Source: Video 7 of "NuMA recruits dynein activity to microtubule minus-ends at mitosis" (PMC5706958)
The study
The authors use a laser to cut kinetochore-fibers (k-fibers, the microtubule bundles attached to chromosomes) in living mitotic mammalian cells. Each cut creates new microtubule minus-ends. They ask which proteins go to these ends and what moves the ends, focusing on NuMA and the motor dynein with its partner dynactin.

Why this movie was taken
It belongs to tests of NuMA pieces in human RPE1 cells whose own NuMA was knocked out with inducible Cas9. This cell expresses GFP-C-tail1+2A (NuMA amino acids 1701–1981, without the N-terminal part that binds dynein-dynactin), shown in green; microtubules (siR-tubulin in the paper's live-imaging methods) appear to be the red/orange channel. One spinning-disk confocal slice, single panel. Bright green at the left comes from a neighbouring interphase cell. 'X' marks the cut, '*' the plus-end of the cut k-fiber, the arrowhead its new minus-end. Clock min:s, 00:00 is the first frame after the cut; it runs from −00:23 to 01:10. Scale bar 5 µm.

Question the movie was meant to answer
Where is this NuMA fragment before and after the cut, and what does the cut k-fiber do?

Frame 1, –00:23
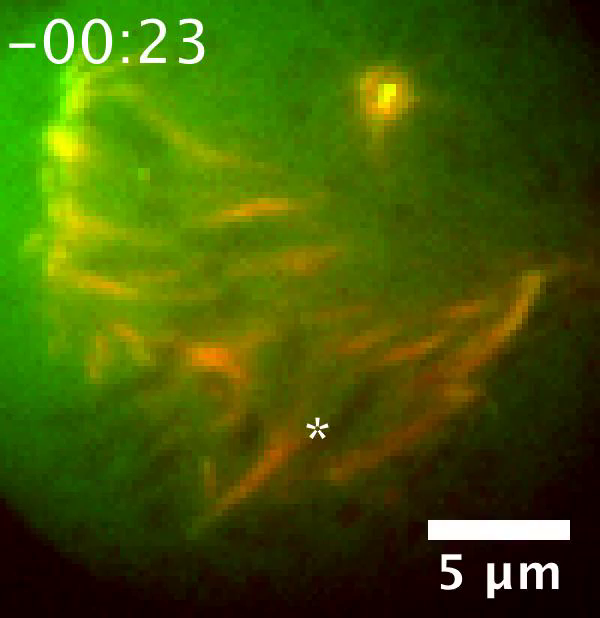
The mitotic spindle in this RPE1 cell has to hold its chromosomes on k-fibers, whose plus-ends sit at kinetochores and whose minus-ends normally gather at two poles. In mammalian spindles, NuMA binds minus-ends and recruits dynein-dynactin, which walks toward the minus-ends of neighbouring microtubules and so hauls its minus-end cargo poleward, focusing the poles. Here the cell's own NuMA has been knocked out and replaced by a tail fragment lacking the dynein-dynactin-binding part. Cutting a k-fiber will create fresh minus-ends away from any pole, testing whether this fragment can find them and whether finding them is enough to move the fiber.

Before the cut, the spindle is already poorly focused: its k-fibers splay out, and on one side their outer ends spread along a broad front instead of meeting at a point. A compact spot rich in both tubulin and the fragment lies apart from the bundles, probably a centrosome that has lost its k-fibers, as also happens in other unfocused spindles (PMC10348741). The fragment is strongest at that spot and at many outer fiber ends, probably minus-ends, although the neighbouring interphase cell adds haze there. Along the shaft of the target k-fiber it does not rise above the haze, and only a weak enrichment sits at that fiber's outer end. The target is still intact and runs outward from its marked plus-end toward the spindle's edge.

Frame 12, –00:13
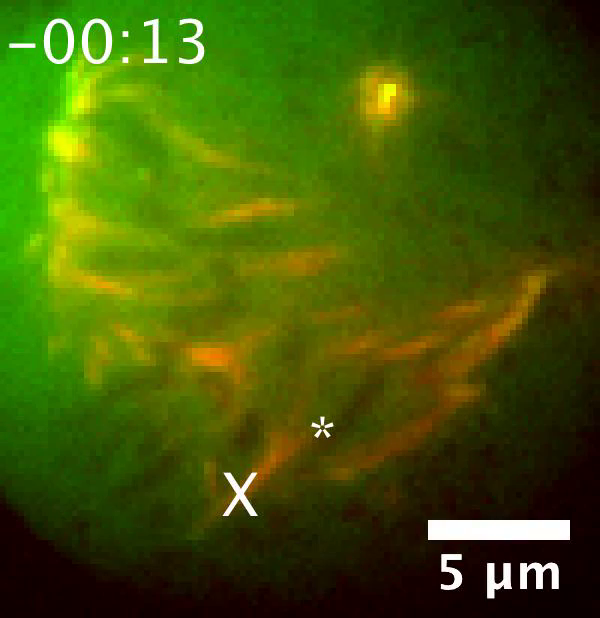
The splayed spindle is almost at rest: over these 10 seconds its k-fibers, the isolated spot and the fragment-rich outer ends barely shift, and the target's plus-end marker moves only slightly. Loss of focus is therefore a fairly steady state on this timescale, which gives a baseline for judging any movement after the cut.

The X marks where the laser will sever the target k-fiber, roughly 3–4 µm from its plus-end. Tubulin is still visible on both sides of the mark, with the outer part faint, so there is no sign yet of a break, although the X hides the site itself. The fragment shows no obvious local concentration beside the X, as expected if few minus-ends are exposed mid-fiber. In other work on cut k-fibers, the kinetochore-attached piece survives and carries the new minus-ends, while the outer piece, left with exposed plus-ends, quickly depolymerizes.

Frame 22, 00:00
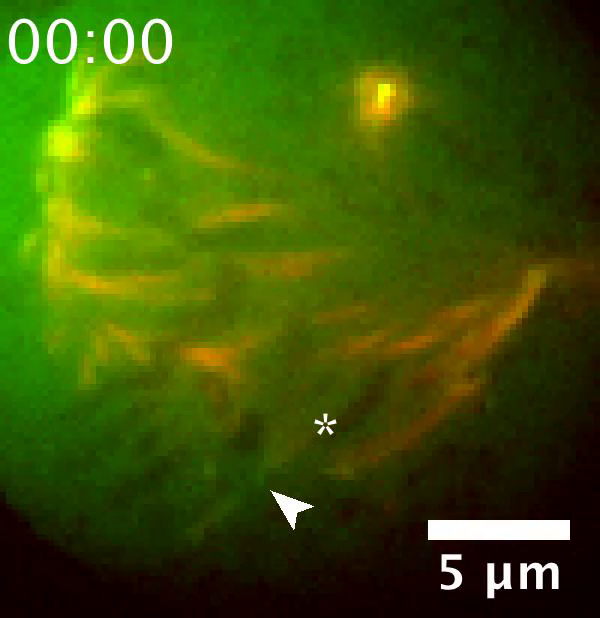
The laser has now severed the target k-fiber, leaving a kinetochore-attached stub about 3 µm long whose new minus-ends are marked by the arrowhead. The fiber was still continuous up to the X 5 seconds earlier, so the break falls within the last few seconds.

Tubulin signal has dropped to about half within 2 µm of the cut, including along much of the stub, and the loss fades with distance: microtubules about 3 µm away also lose roughly a quarter to a third, while those beyond about 8 µm lose little. Such a graded loss reaching uncut fibers points to bleaching of the tubulin label by the laser, so the dimming does not by itself show that the stub depolymerized. A faint streak also persists beyond the cut, ending where the intact fiber ended and still carrying some fragment there, so the outer piece may not have fully disassembled yet.

The fragment forms no clear concentration at the new minus-ends; the area there looks fragment-rich mainly because tubulin signal was lost. The ends are only seconds old, and binding probably needs time to accumulate. The plus-end has barely moved, so the cut itself did not displace the stub noticeably.

Away from the cut, faint microtubules arc out of the isolated spot, which supports reading it as a centrosome that still holds microtubules but no k-fibers.

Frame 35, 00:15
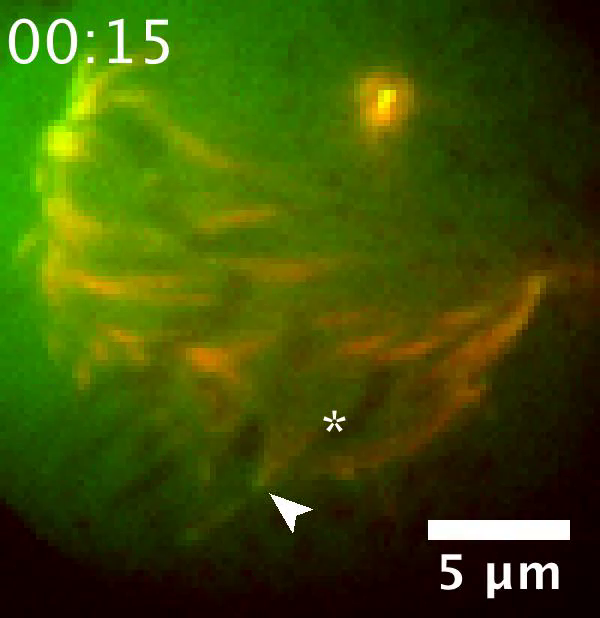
The new minus-ends have collected the NuMA tail fragment quickly. A small fragment-rich spot emerges at the tip of the kinetochore-attached stub within the first 5–10 seconds, and by 15 seconds it stands out from the haze about twice as strongly as that place did just after the cut. Its position at the tip shows that the fragment can reach exposed minus-ends without the dynein-dynactin-binding part. Whether it binds them directly is open: the same stretch of NuMA, purified, bound microtubules poorly and had no clear effect on their minus-ends (PMC11812572), so a partner protein may help in cells.

Recruitment has not pulled the stub anywhere: its minus-end shifts by only about 0.1 µm, no more than the surrounding spindle, with no run along neighbouring k-fibers. The plus-end marker drifts about 0.3 µm away from it, perhaps through slight kinetochore movement with plus-end growth, though that is near the marking error.

Tubulin signal is partly returning along the stub, probably as unbleached label exchanges in, which supports bleaching rather than depolymerization as the main cause of the dimming. The faint streak beyond the cut persists along the path of the former outer piece, with fragment still at its outer end. It may be microtubules of that piece that escaped the cut, or others lying along it.

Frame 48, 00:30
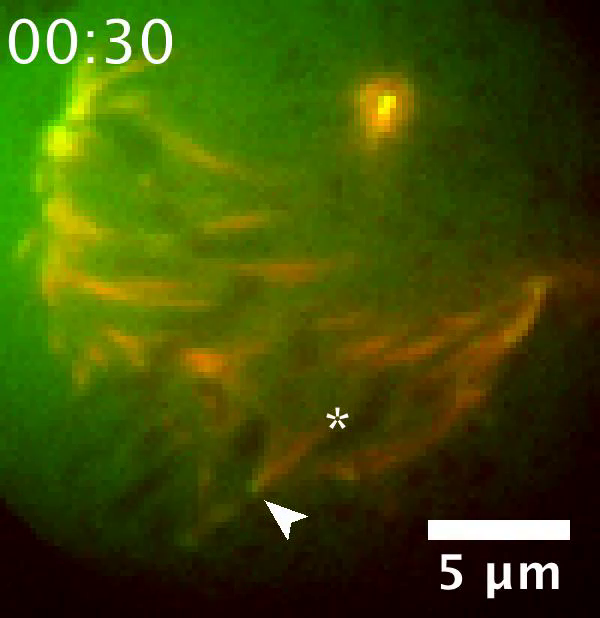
The NuMA tail fragment is now clearly enriched at the new minus-ends. The spot at the stub's tip brightens a little more until about 20 seconds and is then level, so most of the recruitment is over within 20 seconds of the cut. It stays at the tip rather than spreading along the stub, strengthening the case that the fragment selects exposed minus-ends without needing dynein-dynactin to deliver it.

Recruitment still produces no dynein-like pull. The minus-end shifts only about 0.3 µm outward along the fiber's own axis, part of which is a 0.1–0.2 µm shift shared by the spindle, while the plus-end marker moves slightly the other way, so the stub appears roughly 0.4–0.5 µm longer. Tubulin addition at the kinetochore could contribute, but such a rate would be far above the average 0.4 µm/min regrowth of cut fibers in other unfocused spindles (PMC10348741). Marking error and the returning visibility of the stub's dim ends probably add to it. In a PtK2 cell of this study with GFP-NuMA, the new minus-ends moved poleward at about 3 µm/min.

Tubulin signal keeps recovering along the stub, making it distinct again, and it also rises along the streak beyond the cut. Elsewhere, the spindle remains splayed and nearly still.

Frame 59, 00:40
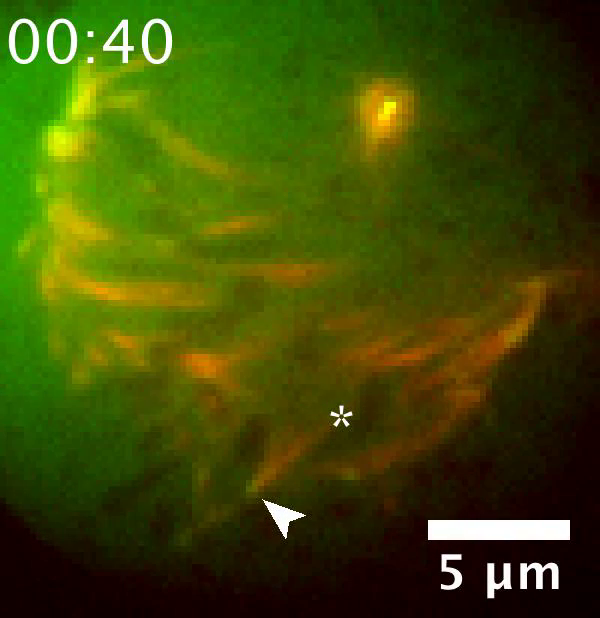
The cut k-fiber keeps the NuMA tail fragment at its minus-ends but remains where it was, so binding is still uncoupled from transport. The fragment-rich spot stays at the stub's tip and shows no steady gain in brightness over these 10 seconds, extending the level reached by about 20 seconds. Recruitment has probably reached a plateau, as if most available sites are occupied, though so faint a spot makes that tentative.

The minus-end moves by about 0.1 µm and does not swing toward or slide along a neighbouring k-fiber. With 40 seconds now elapsed, a simple delay in fragment loading becomes a less likely reason for the lack of movement; the missing dynein-dynactin link fits better. The plus-end marker shifts about 0.2 µm away from the tip, continuing the slight apparent lengthening and still compatible with tubulin addition at the kinetochore.

Tubulin signal is now clearer right up to the tip, so the stub's minus-ends show no visible shrinkage. The rest of the splayed spindle barely changes.

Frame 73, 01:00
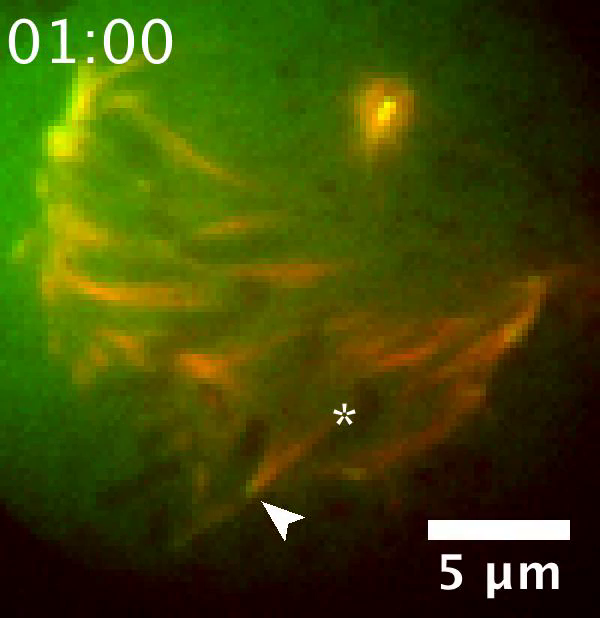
The NuMA tail fragment is still held at the new minus-ends a full minute after the cut, and the k-fiber stub still goes nowhere. The spot stays at the tip with little change in brightness, which supports the plateau: probably bound fragment is exchanging or simply staying on a fixed number of minus-ends.

The minus-end and plus-end markers each shift only about 0.1 µm over these 20 seconds, and the stub does not pivot toward a neighbouring fiber. Any lengthening in this interval is within marking error. Across the whole minute the markers have separated by about 1.2 µm, but some 1 µm of that came in the first 40 seconds, when the stub was dimmest and hardest to mark. The present pace, about 0.6 µm/min, is plausible for tubulin addition at an attached kinetochore while the minus-ends stay stable; the early pace is probably inflated.

Tubulin signal along the stub is stronger and sharper, further favouring bleaching over depolymerization as the cause of the early dimming. Tubulin also strengthens along the inner part of the streak, toward the stub's tip. The rest of the spindle remains splayed, as expected if minus-end binding without dynein-dynactin cannot restore focus.

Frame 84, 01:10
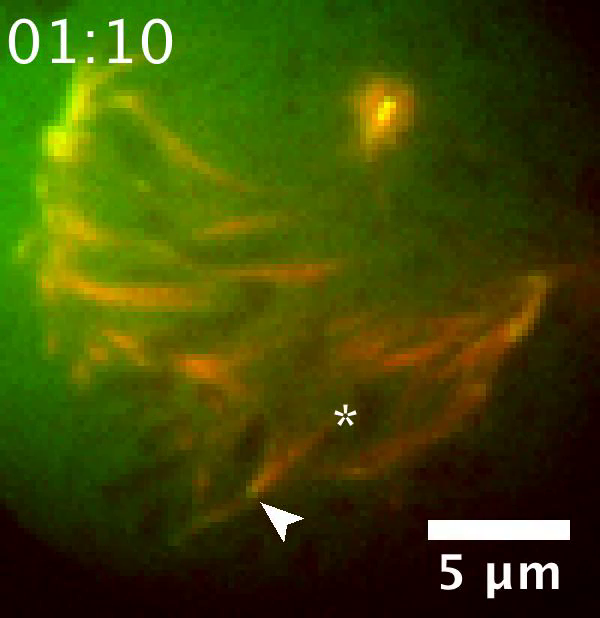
The cut k-fiber ends the movie as it has been since about 20–30 seconds: its minus-ends hold the NuMA tail fragment and nothing carries them poleward. Over these 10 seconds the fragment stays confined to the stub's tip with no clear change in amount, and both ends shift by less than 0.1 µm, so there is no late onset of transport.

The streak beyond the cut is still present at 70 seconds. Its tubulin signal is now about twice that just after the cut, and it runs continuously up to the stub's tip, which it meets at a slight angle. A fully severed outer piece with exposed plus-ends should have disappeared by now. The streak is therefore either neighbouring microtubules or some microtubules of the target that were bleached but never cut, and its position along the former fiber keeps the second option open. Such a bridge could help hold the stub in place.

In this cell, then, the tail fragment reaches new minus-ends without NuMA's dynein-dynactin-binding part, but its presence there does not move them. The persistently splayed spindle fits the same loss of pulling, although attributing it to the missing dynein-dynactin link relies on comparison with cells carrying full-length NuMA.

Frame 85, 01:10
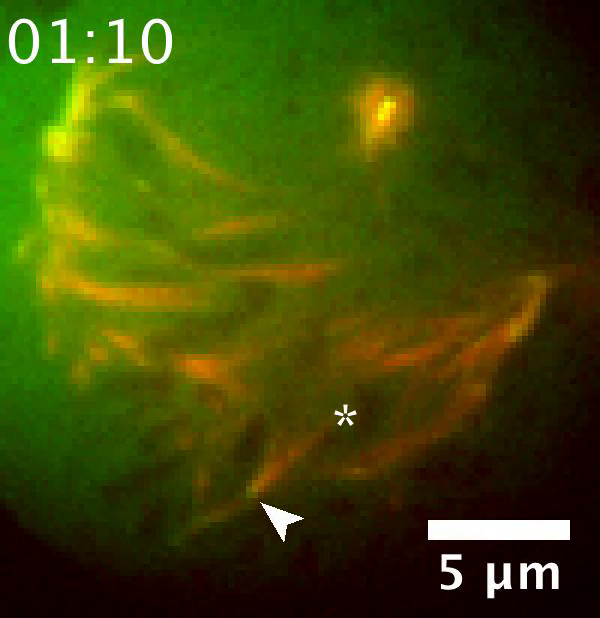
The cut k-fiber has had no further time to respond: the clock still reads 01:10 and the spindle is unchanged, so this is the same moment held at the end of the movie. It adds no evidence for or against later transport, or for how long the NuMA tail fragment stays bound.

The end state is therefore the one already described. The stub, now about 4.3 µm from plus-end marker to minus-end tip, keeps a small fragment-rich spot at that tip, and the surrounding k-fibers remain splayed. The apparent lengthening of about 1.3 µm since the cut still rests on marker positions, so growth at the kinetochore remains a guess.

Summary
In mammalian spindles, NuMA binds k-fiber minus-ends and recruits dynein-dynactin, which pulls them poleward and focuses the poles. This RPE1 cell has only a NuMA tail fragment lacking the dynein-dynactin-binding part. From –00:23 its spindle is splayed, with the fragment enriched at many outer fiber ends and at an isolated spot, probably a detached centrosome.

By 00:00 the laser has cut one k-fiber, leaving a stub about 3 µm long with new minus-ends. Tubulin signal drops by about half near the cut, less so on fibers farther away, and then recovers, which suggests bleaching more than depolymerization. The fragment emerges at the stub's tip within 5–10 seconds, reaches its full level by about 00:20, and changes little through 01:10.

The stub is not hauled toward a pole. Its minus-end drifts about 0.5 µm outward in 70 seconds, part of it a shift shared by the whole spindle, with no pivot or slide along a neighbour, and the spindle stays splayed. In a PtK2 cell of this study with GFP-NuMA, new minus-ends moved poleward at about 3 µm/min. The tail can therefore occupy minus-ends without visibly moving them, probably because it cannot engage dynein-dynactin.

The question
Before the cut (–00:23), the fragment is enriched at many outer fiber ends, probably minus-ends, and at the isolated spot. On the target k-fiber it is weakly enriched at the outer end and not detectable along the shaft. After the cut, it gathers at the new minus-ends, first faintly at 00:05–00:10 and clearly from 00:20 to 01:10. The k-fiber stub stays nearly in place, without rapid poleward transport.

For this cell, the movie answers clearly on transport and fairly clearly on recruitment, where the spot is small and neighbouring haze raises the background. It answers only partly why. Another NuMA-knockout RPE1 cell in this study, without the fragment, also fails to transport its cut fiber, so the tail does not appear to restore pulling. Blaming the missing dynein-dynactin link still needs full-length NuMA in the same cells, and uncut bridging microtubules could also restrain the stub: a tubulin streak along the former outer piece persists and by 01:10 reaches the stub's tip.

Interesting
1. The stub appears to lengthen by about 1.3 µm in 70 seconds, with some 1 µm of it in the first 40. Tubulin may be adding at the kinetochore while the minus-ends stay stable, as cut fibers do elsewhere, but those regrow at only about 0.4 µm/min in unfocused spindles and 0.85 µm/min in controls (PMC10348741). The early part is therefore probably inflated by hand-placed markers on a dim stub. Confidence is low. Photoactivated tubulin marks and a labelled kinetochore would show where growth occurs.

2. Several k-fibers on one side still converge at a fragment-rich tip, while those on the other side end along a broad front. Another motor, such as the minus-end-directed kinesin HSET, crosslinking by the fragment itself, or residual NuMA could hold them together. The convergence is clear; its cause is a guess. HSET depletion and NuMA immunostaining would separate these.

3. The fragment finds minus-ends here within seconds, yet the same piece, purified, bound microtubules poorly and did not clearly affect their ends (PMC11812572). A partner in the cell may help; IFT88 is needed for NuMA to enrich at cut k-fiber ends in LLC-PK1 cells (PMC6635507). Whether that applies to this fragment is a guess, which depleting IFT88 in these cells would test.

4. The isolated tubulin- and fragment-rich spot persists without visible k-fibers, though faint microtubules arc from it. If it is a centrosome, the tail may bind its minus-ends without holding k-fibers there. Confidence is moderate, since one optical slice could miss connections. A centrin marker and z-stacks would test this.

